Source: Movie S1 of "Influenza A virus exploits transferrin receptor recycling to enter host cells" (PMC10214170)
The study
The authors look for host surface proteins near attached influenza A virus, and test whether TfR1, a receptor that continuously recycles between the cell surface and endosomes, plays a part in virus uptake.

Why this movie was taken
It is the video for Fig. 5I, following one virus-like particle (VLP) on a live CHO Pro5 hamster cell expressing TfR1 fused to BFP. The VLP carries influenza HA and NA on its surface and mNeonGreen-M1 inside. It was recorded in TIRF (only fluorescence close to the coverslip) and in epifluorescence (also deeper signal); TfR1-BFP was recorded in TIRF only. There are three panels without labels. Probably left is TfR1-BFP in a false-colour intensity scale (black/blue low, green, red, white high), middle the VLP in TIRF (green), and right the VLP in epifluorescence (magenta); this assignment is inferred. Cells were monitored for 30 min; the file has 25 frames, with no clock or scale bar visible and no stated frame interval.

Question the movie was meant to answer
How do the VLP signals in TIRF and epifluorescence behave over time, and how do they relate to the TfR1 signal?

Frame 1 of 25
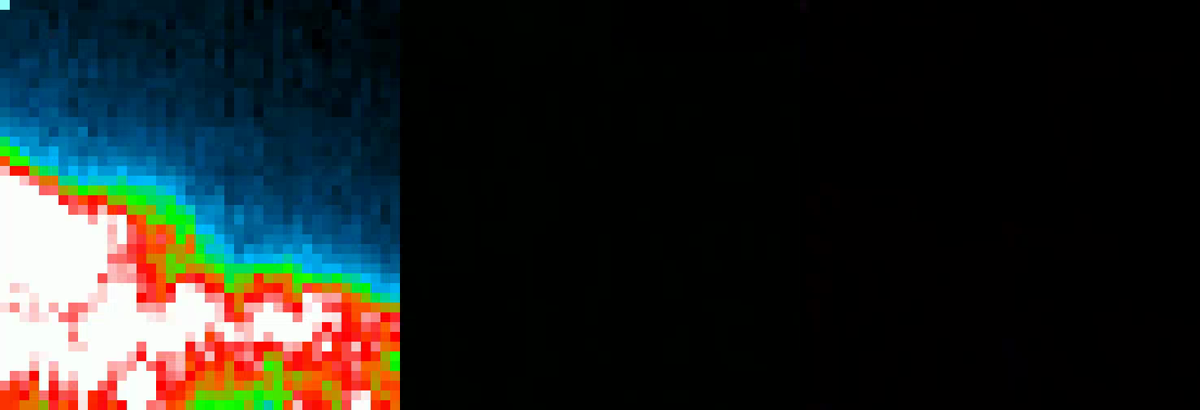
The ventral membrane of a CHO Pro5 cell lies against the coverslip, carrying TfR1-BFP. TfR1 normally binds iron-loaded transferrin, enters through clathrin-coated pits, releases iron in acidic endosomes and returns to the surface within minutes, so it keeps a steady inward traffic running. Influenza HA binds sialic acid on many surface glycoproteins and glycolipids, each bond weak, while NA cleaves sialic acid. A particle therefore holds on through many bonds and could be carried in by whichever receptors it engages. The VLP tests this: its mNeonGreen-M1 should appear in both TIRF and epifluorescence while it sits at the ventral membrane, and fade in TIRF but persist in epifluorescence if it moves inward.

At this moment the cell shows its receptor but no detectable particle. TfR1-BFP falls off steeply at the cell margin, and inside it is uneven, with saturated patches beside dimmer membrane. These patches probably combine receptor clusters, recycling endosomes close to the membrane and areas of tighter adhesion, which TIRF alone cannot separate. Both presumed VLP channels are essentially empty, so the particle has probably not yet arrived in this region. This gives a baseline for TfR1 before contact.

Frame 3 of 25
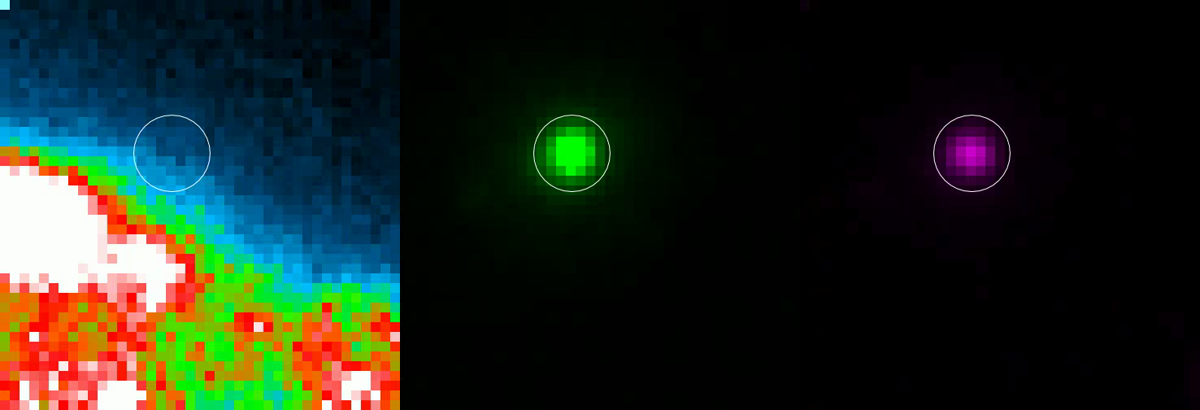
The VLP has arrived, and it has landed just outside the bright TfR1 margin. Its mNeonGreen-M1 is absent in frame 2 and present in both TIRF and epifluorescence in frame 3. This abrupt appearance fits a particle captured from the medium. The strong TIRF signal puts it within roughly a couple of hundred nanometres of the glass, so this is the starting state, with no sign of uptake. The cell edge is a likely landing site because particles can reach it easily, whereas the adherent underside is tightly closed off.

TfR1-BFP is low at the landing spot and shows no local cluster, so any receptor engagement is still unproven. HA may be holding sialic acid on a thin, receptor-poor lamella, or the particle may be stuck to the glass beside the cell.

Meanwhile the cell has reshaped its margin slightly and its saturated TfR1 patches have broken up and rearranged. That suggests moving carriers or changing membrane contact rather than fixed adhesions. These shifts began before the particle appeared, so they are not a response to it.

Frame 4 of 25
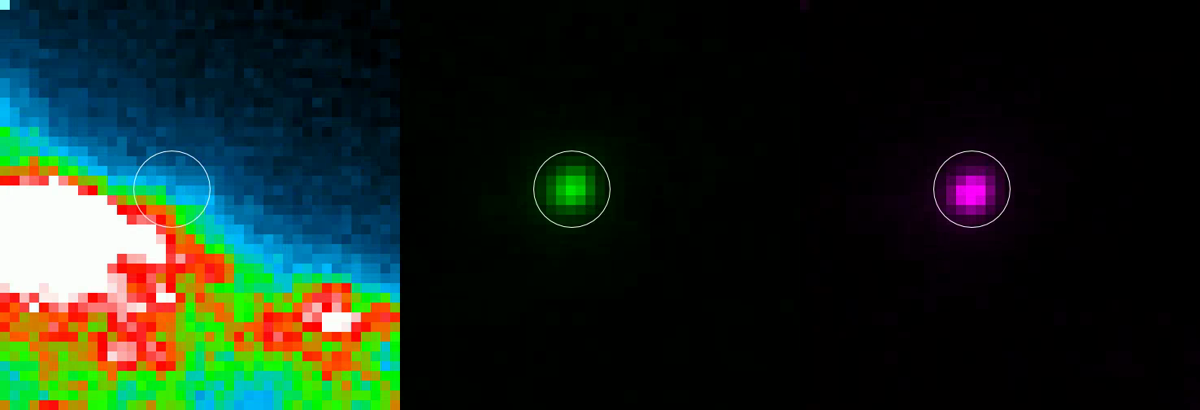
The VLP has moved toward the cell body and now sits at the TfR1-BFP margin, where the receptor signal climbs steeply on its cell-facing side. This shift makes firm sticking to the glass, which I left open earlier, less likely. The particle is probably held by a mobile attachment: HA bonds breaking and re-forming while NA trims sialic acid, bound receptors diffusing, or rearward membrane and actin flow at the cell edge. One step cannot separate these.

Its mNeonGreen-M1 has dimmed in TIRF but brightened in epifluorescence. Bleaching or loss of M1 should lower both, so the particle has probably risen slightly from the glass, perhaps onto the sloping cell edge, and come closer to the epifluorescence focus. TIRF signal remains clear, so this is not yet evidence of uptake.

TfR1 shows no separate spot under the particle. Its higher signal there comes from the margin, so overlap alone does not show binding.

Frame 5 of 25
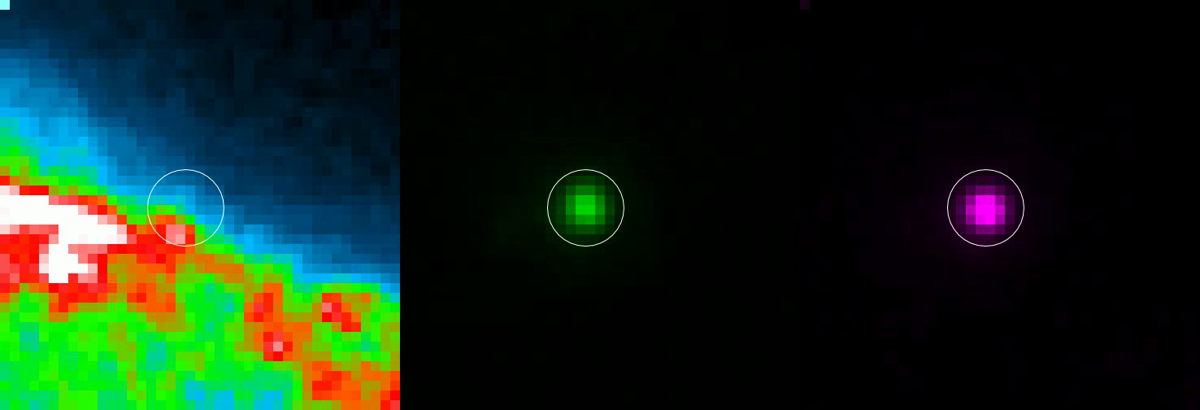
The VLP stays attached while moving further toward the cell and along its edge, still riding the TfR1-BFP margin. This second step makes a mobile attachment more likely. Membrane flow, diffusing receptors and HA bonds exchanging as NA trims sialic acid all remain possible causes. Its mNeonGreen-M1 stays clear in both TIRF and epifluorescence, with no marked further loss in TIRF, so the particle is still close to the ventral surface and shows no sign of uptake.

A small TfR1-rich spot now stands out beside the particle, where the receptor margin bulges slightly outward. The spot lies on the cell-facing side rather than directly under the VLP. It could be receptors gathering near the contact, a coated pit or a recycling endosome passing close to the membrane. Similar small spots appear elsewhere along the edge while the large saturated patch shrinks, so ordinary TfR1 traffic or changing membrane contact could explain it. The spot would need to move with the particle to suggest engagement.

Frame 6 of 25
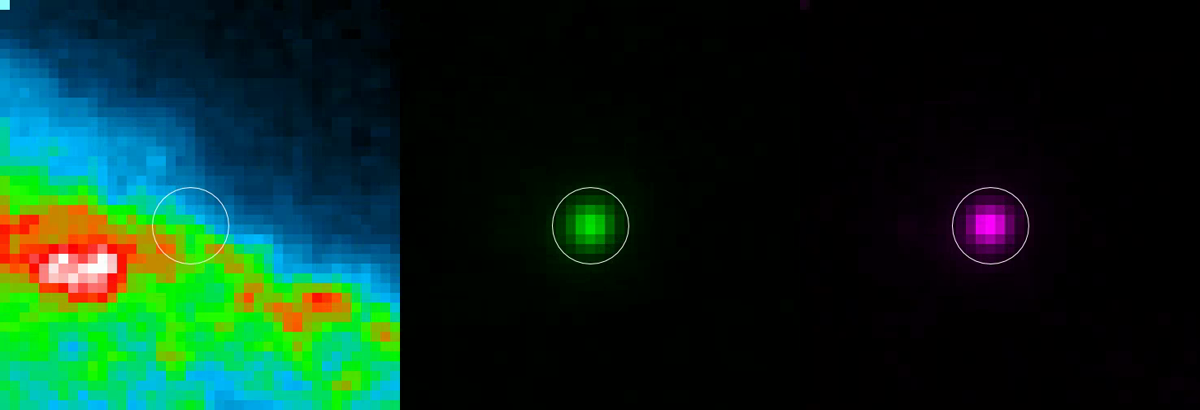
The VLP creeps further inward, and the TfR1-rich zone behind the cell edge pulls back at the same time. The brightest TfR1-BFP contour retreats by about as much as the particle moves, but the outer margin withdraws only about a third as far, and a dim fringe of TfR1 spreads outside it farther along the edge. The particle therefore probably moves inward relative to the edge itself, so passive carriage by a retracting edge explains at most part of its movement. Rearward cortical flow, diffusion of bound receptors or HA–NA exchange could supply the rest. The fringe suggests membrane lifting from the glass rather than true withdrawal.

The TfR1-rich spot beside the particle has faded into the margin, leaving only a weak patch farther to one side. It has not clearly moved with the VLP, which weakens the case for a stable receptor cluster at the contact. The large saturated patch also shrinks and the nearby interior dims, so this is probably a wider change in adhesion or receptor traffic, with some bleaching likely. The mNeonGreen-M1 signal persists in both TIRF and epifluorescence: the VLP is still near the ventral surface, without evidence of uptake.

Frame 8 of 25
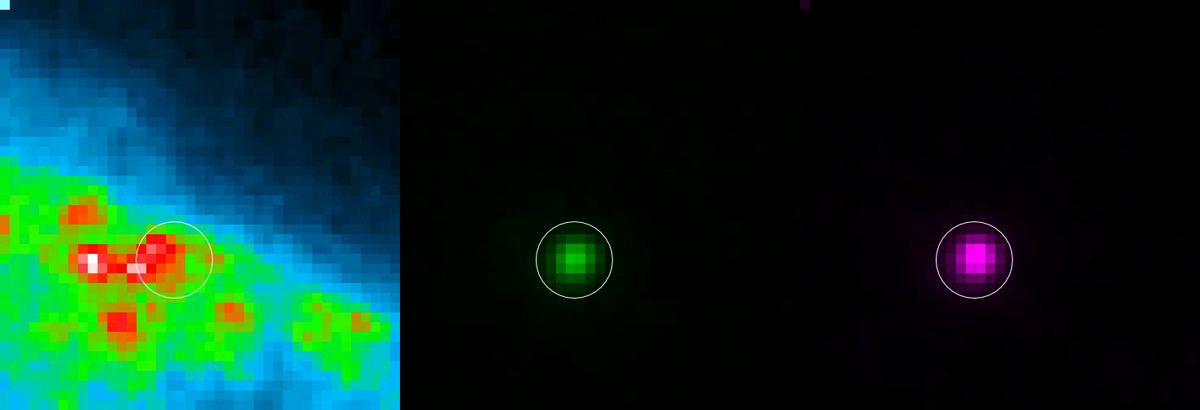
The VLP has moved off the cell margin into the TfR1-rich zone, with most of the inward movement coming in the last step. The steep TfR1-BFP boundary barely shifts, so the particle clearly outpaces the edge and is not simply carried by its retraction. Rearward cortical flow, receptor diffusion or HA–NA rolling could still move it across, or beneath, the membrane.

The large TfR1 patch breaks into discrete spots, and one now partly overlaps the VLP. It first appeared on the particle's flank, and the two then converged rather than travelling together. It could be receptors gathering at the contact, a coated pit or a recycling endosome. Similar spots nearby make chance overlap possible, so lasting co-movement is the test.

The mNeonGreen-M1 signal brightens in TIRF as it dims in epifluorescence, then both reverse. Bleaching cannot explain this; small height or focus changes probably can. The remaining TIRF signal keeps the VLP near the ventral surface, with no demonstrated uptake.

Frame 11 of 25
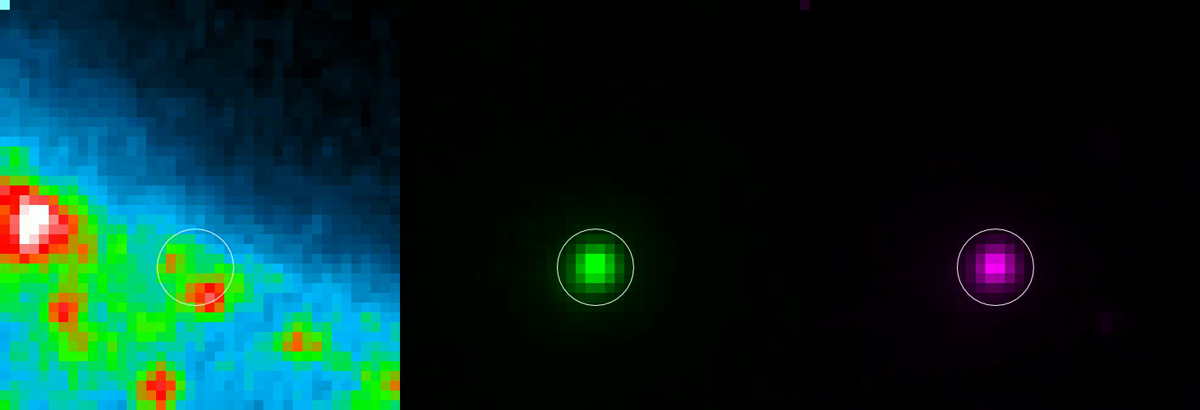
The VLP stays at the ventral surface and drifts a short way along the cell edge, without going deeper. Its mNeonGreen-M1 strengthens in TIRF by frame 9 and stays strong, while epifluorescence only fluctuates. That is the opposite of internalization: the particle has probably settled closer to the glass, or membrane has pressed it down, although a focus shift could contribute. The slow sideways drift fits loosely tethered diffusion or HA–NA exchange better than steady rearward flow.

TfR1 now keeps closer company with the particle. A TfR1-rich spot takes up a place on its cell-facing flank in frame 9, weakens in frame 10 and is strong again in frame 11, each time at nearly the same short distance, and it shifts along the edge in roughly the same direction. It may be one receptor cluster or coated pit travelling loosely with the VLP, but the frames are too far apart to show that it is the same spot each time, and it stays beside the particle rather than under its centre. Ordinary traffic remains plausible: another spot on the opposite flank comes and goes, and larger TfR1 patches appear and vanish well away from the VLP, probably endosomes or shifting membrane contacts.

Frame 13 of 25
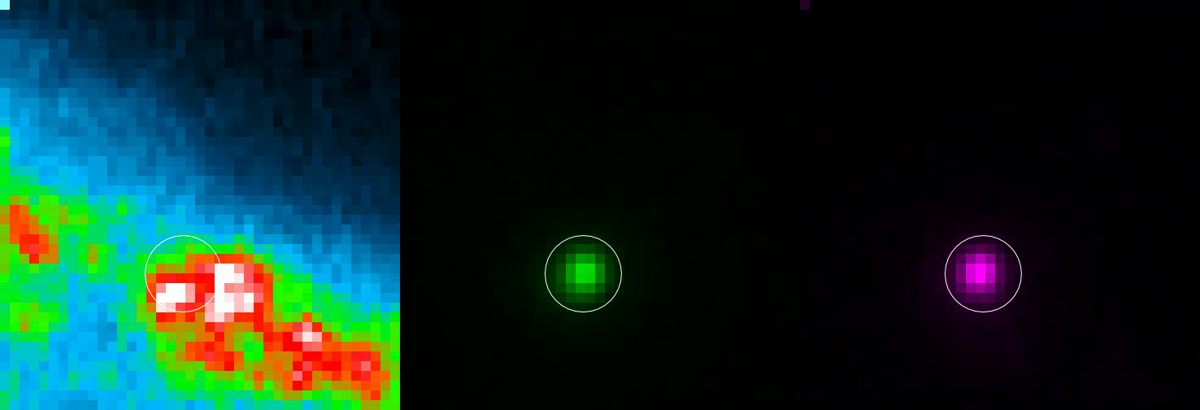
The VLP stays at the ventral membrane, but TfR1 now becomes much more concentrated around it. In frame 12 TfR1-BFP forms an arc along the particle's cell-facing side with a bright spot on its flank. By frame 13 that spot has strengthened, and a larger saturated patch has appeared on the other side. The flank spot keeps a roughly similar position relative to the particle for this one step, so the cell-facing association of the last few frames continues, though both shifts are small.

The enrichment also runs along the cell edge well beyond the contact, while the older patch farther along fades. Recycling endosomes arriving near the membrane, or membrane pressing closer to the glass, therefore probably contribute; local recruitment by the VLP is possible. The dark area outside the cell keeps the same level, so the rise is not a change of display scaling.

Its mNeonGreen-M1 dims in TIRF and stays dimmer than in frame 11, while epifluorescence holds or brightens slightly. That argues against M1 loss and fits a small lift or focus change, not yet sustained inward movement.

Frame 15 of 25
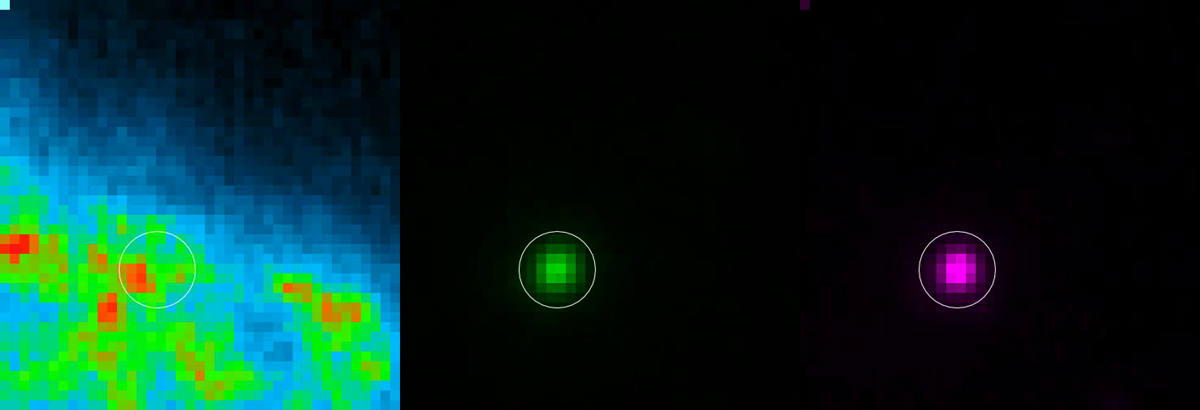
The VLP keeps drifting along the cell edge at the ventral membrane, while the TfR1 enrichment that had surrounded it disperses. The saturated patches beside it are gone by frame 14, leaving only diffuse, moderate TfR1-BFP at the contact. The nearest bright spot then lies well off its flank, so the brief co-movement I noted does not hold up as a stable complex. By frame 15 a smaller spot overlaps the particle off-centre, too new to distinguish engagement from passing traffic.

TfR1 also falls along the neighbouring edge, so the earlier surge was probably mostly a regional burst of endosomes or closer membrane contact that has since relaxed. The particle's steady drift through this turnover suggests it does not depend on a large TfR1 cluster, though a few bound receptors would be hard to see.

Its mNeonGreen-M1 dims slightly in TIRF in frame 15 while brightening in epifluorescence. That is the direction expected for inward movement, but similar shifts have reversed before, so uptake is not shown.

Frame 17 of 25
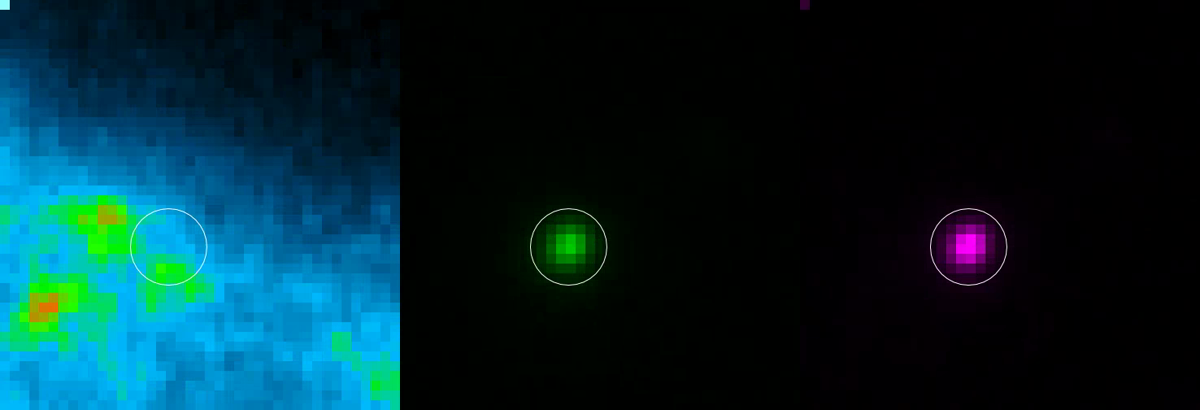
The VLP stays at the ventral membrane but drifts back toward the cell margin and along it, reversing its earlier net inward course. Steady rearward flow alone would not produce this outward step. Tethered diffusion or HA–NA exchange fits better, although local edge movement could contribute.

TfR1-BFP does not stay centred on the particle. The spot that overlapped it gives way in frame 16 to strong patches on its flank, which are much dimmer by frame 17. A weaker patch persists on the cell-facing side and shifts slightly with the VLP. This could be brief co-movement, but one small step cannot establish receptor engagement. TfR1 also dims well away from the contact, so receptor traffic or looser membrane contact probably explains much of the loss, with some bleaching or grain differences possible.

mNeonGreen-M1 brightens in TIRF and dips in epifluorescence, then both reverse. The inward-looking change in frame 15 was therefore not sustained. These swings suggest small height or focus changes, with uptake still not shown.

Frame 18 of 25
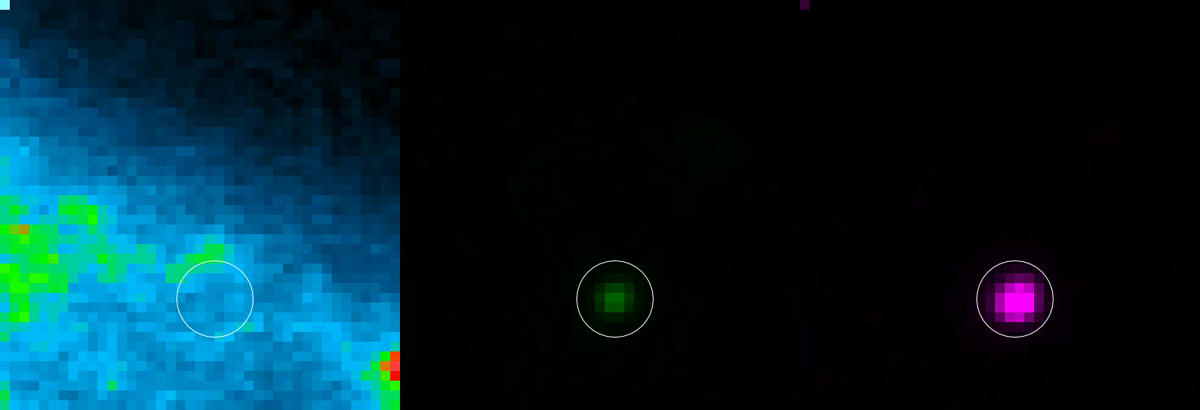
The VLP may be starting to leave the ventral membrane. It makes a long step along the cell edge and somewhat inward, about five times its average step since frame 5, while its mNeonGreen-M1 falls to roughly a third in TIRF and brightens in epifluorescence. M1 loss or bleaching would lower both signals, so the particle has probably risen from the glass. In A549 lung cells, fast directed motion of influenza particles became rare when endocytosis was blocked (PMC7371231), so the longer step could mean an endocytic carrier beginning to move; but a particle on lifting membrane, or a weakened tether, would look the same. Some TIRF signal remains and smaller opposing changes have reversed before, so persistence is the test.

TfR1-BFP is low beneath the particle, which now lies over some of the dimmest membrane at this distance from the edge. The cell-facing patch I noted has not kept its place beside it: the nearest brighter patch now lies on the outer flank. That weakens the hint of co-movement. It does not exclude a few TfR1 molecules travelling with the VLP, since TfR1 was imaged only in TIRF and would also dim on moving inward. Patches changing elsewhere fit continuing receptor traffic.

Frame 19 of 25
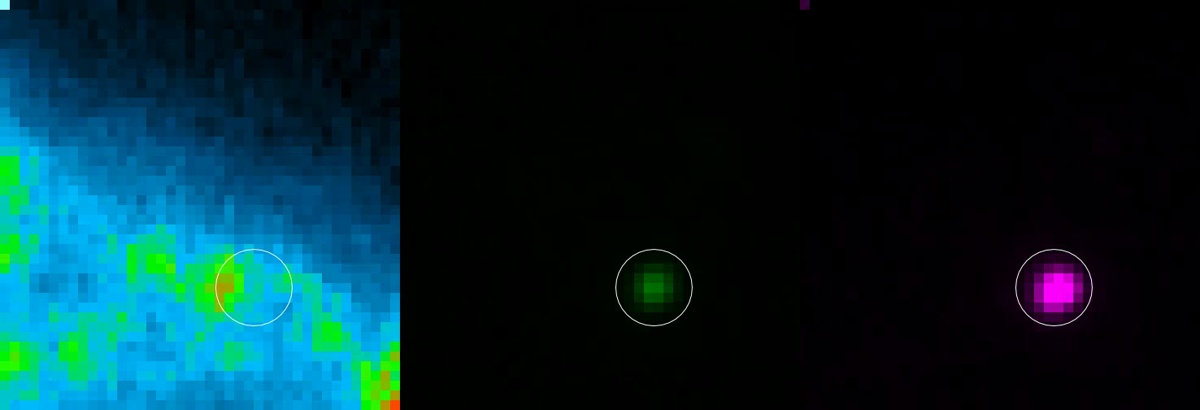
The VLP stays lifted from the ventral membrane while it keeps travelling. Its mNeonGreen-M1 recovers only slightly in TIRF, to less than half its level before the drop, and epifluorescence stays as strong as ever. Earlier swings reversed within a frame or two and were much smaller, so this persistence strengthens the case that the particle is leaving, though it still lies within reach of the TIRF field.

It takes another long step, this time along the cell edge and nearly as far outward, back toward the margin. Leaving the glass is therefore not the same as heading into the cell body. Two long steps in a row after a phase of short ones suggest a change in how the particle is held: an endocytic carrier just beneath the membrane could move this way, but so could a particle on a looser tether.

A TfR1-rich spot now overlaps the particle's trailing flank, close to where the VLP sat one frame earlier. The previous outer-flank patch may have shifted or been replaced; either way, receptor and particle did not make the same step. New patches also line the nearby margin as the large one farther along breaks up, so ordinary receptor traffic or changing membrane contact remains as plausible as recruitment by the VLP.

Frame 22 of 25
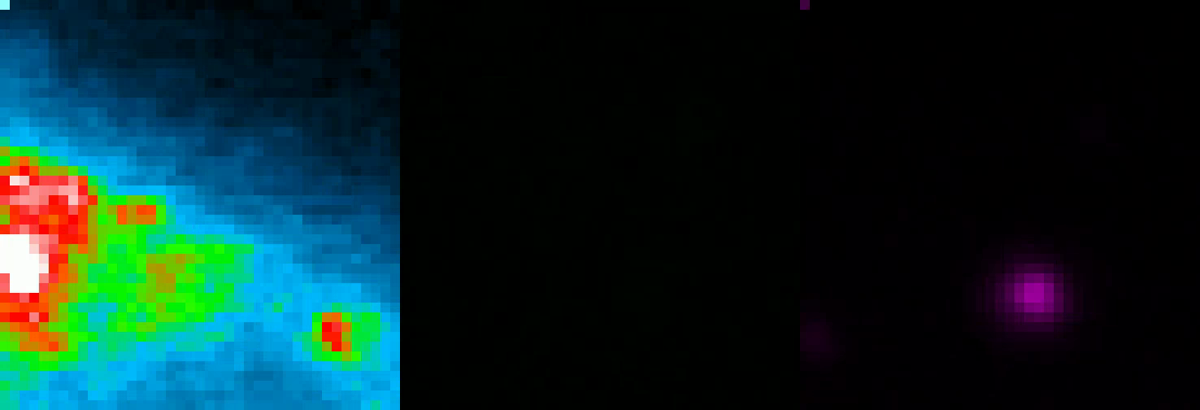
The VLP leaves the ventral membrane and has probably been internalized. Its mNeonGreen-M1 dims stepwise in TIRF and is undetectable by frame 22, while epifluorescence stays strong through frame 21. This sequence is poorly explained by bleaching or M1 loss. Epifluorescence then dims at its peak and broadens while most of its total signal remains, as expected of a particle rising out of focus. The particle makes one more long step along the edge, comes back about as far, and only then moves inward with a shorter step. The back-and-forth fits a carrier or loosely held particle moving along the margin rather than one steadily drawn toward the cell centre.

TfR1-BFP brightens around it and its spots stay sharp, arguing against focus drift or general membrane lifting. Free detachment is less likely because the VLP stays close by, but movement onto the upper surface remains possible. A second, much fainter M1 particle appears in frame 22 farther inside the cell's outline, in epifluorescence only; it may be another VLP already inside or one on the upper surface.

TfR1 is only moderate beneath the particle in frame 20; the nearby TfR1 spot stays at the margin as the VLP departs. The larger surge probably reflects endosomes or closer contact farther along the edge. Receptors carried inward would leave TIRF too, so joint uptake is neither shown nor excluded.

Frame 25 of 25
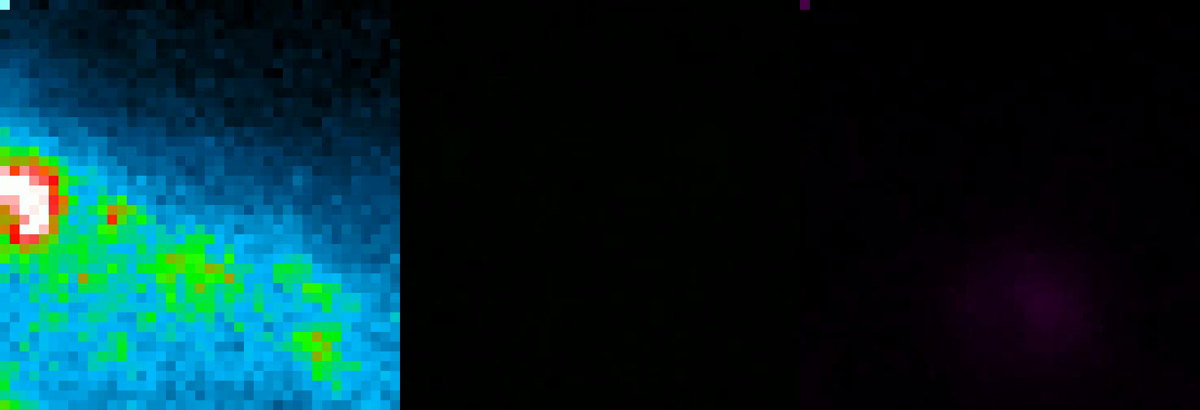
The VLP moves deeper, completing its departure from the ventral membrane. In frame 23 it is a little brighter and tighter in epifluorescence than in frame 22, though still broader than when it was on the membrane, with at most a trace in TIRF. It was therefore hovering just above the ventral focal plane. The abrupt step comes in frame 24: the mNeonGreen-M1 spot roughly doubles in radius and becomes dim at its peak with little sideways shift, and stays so in frame 25 while TIRF remains empty. Most of the total M1 signal is still there, about four-fifths in frame 24 and nearly all in frame 25, so M1 has been defocused rather than lost. TfR1 spots stay sharp in frame 24, so a movement of the particle fits better than focus drift. M1 released by fusion should disperse further; this blur holds its size.

An endocytic carrier moving inward is the likeliest cause, although passage to the upper surface is not excluded. The fainter second M1 particle moves inward by several times its neighbour's step in frame 23 and has almost left view in frame 24, so the two move independently.

The nearest bright TfR1 spot remains at the margin, to one side, and fades only in frame 25; TfR1 also falls more widely, consistent with ongoing traffic or bleaching. Uptake is therefore probable, but TIRF-only TfR1 imaging cannot show whether receptors went with it.

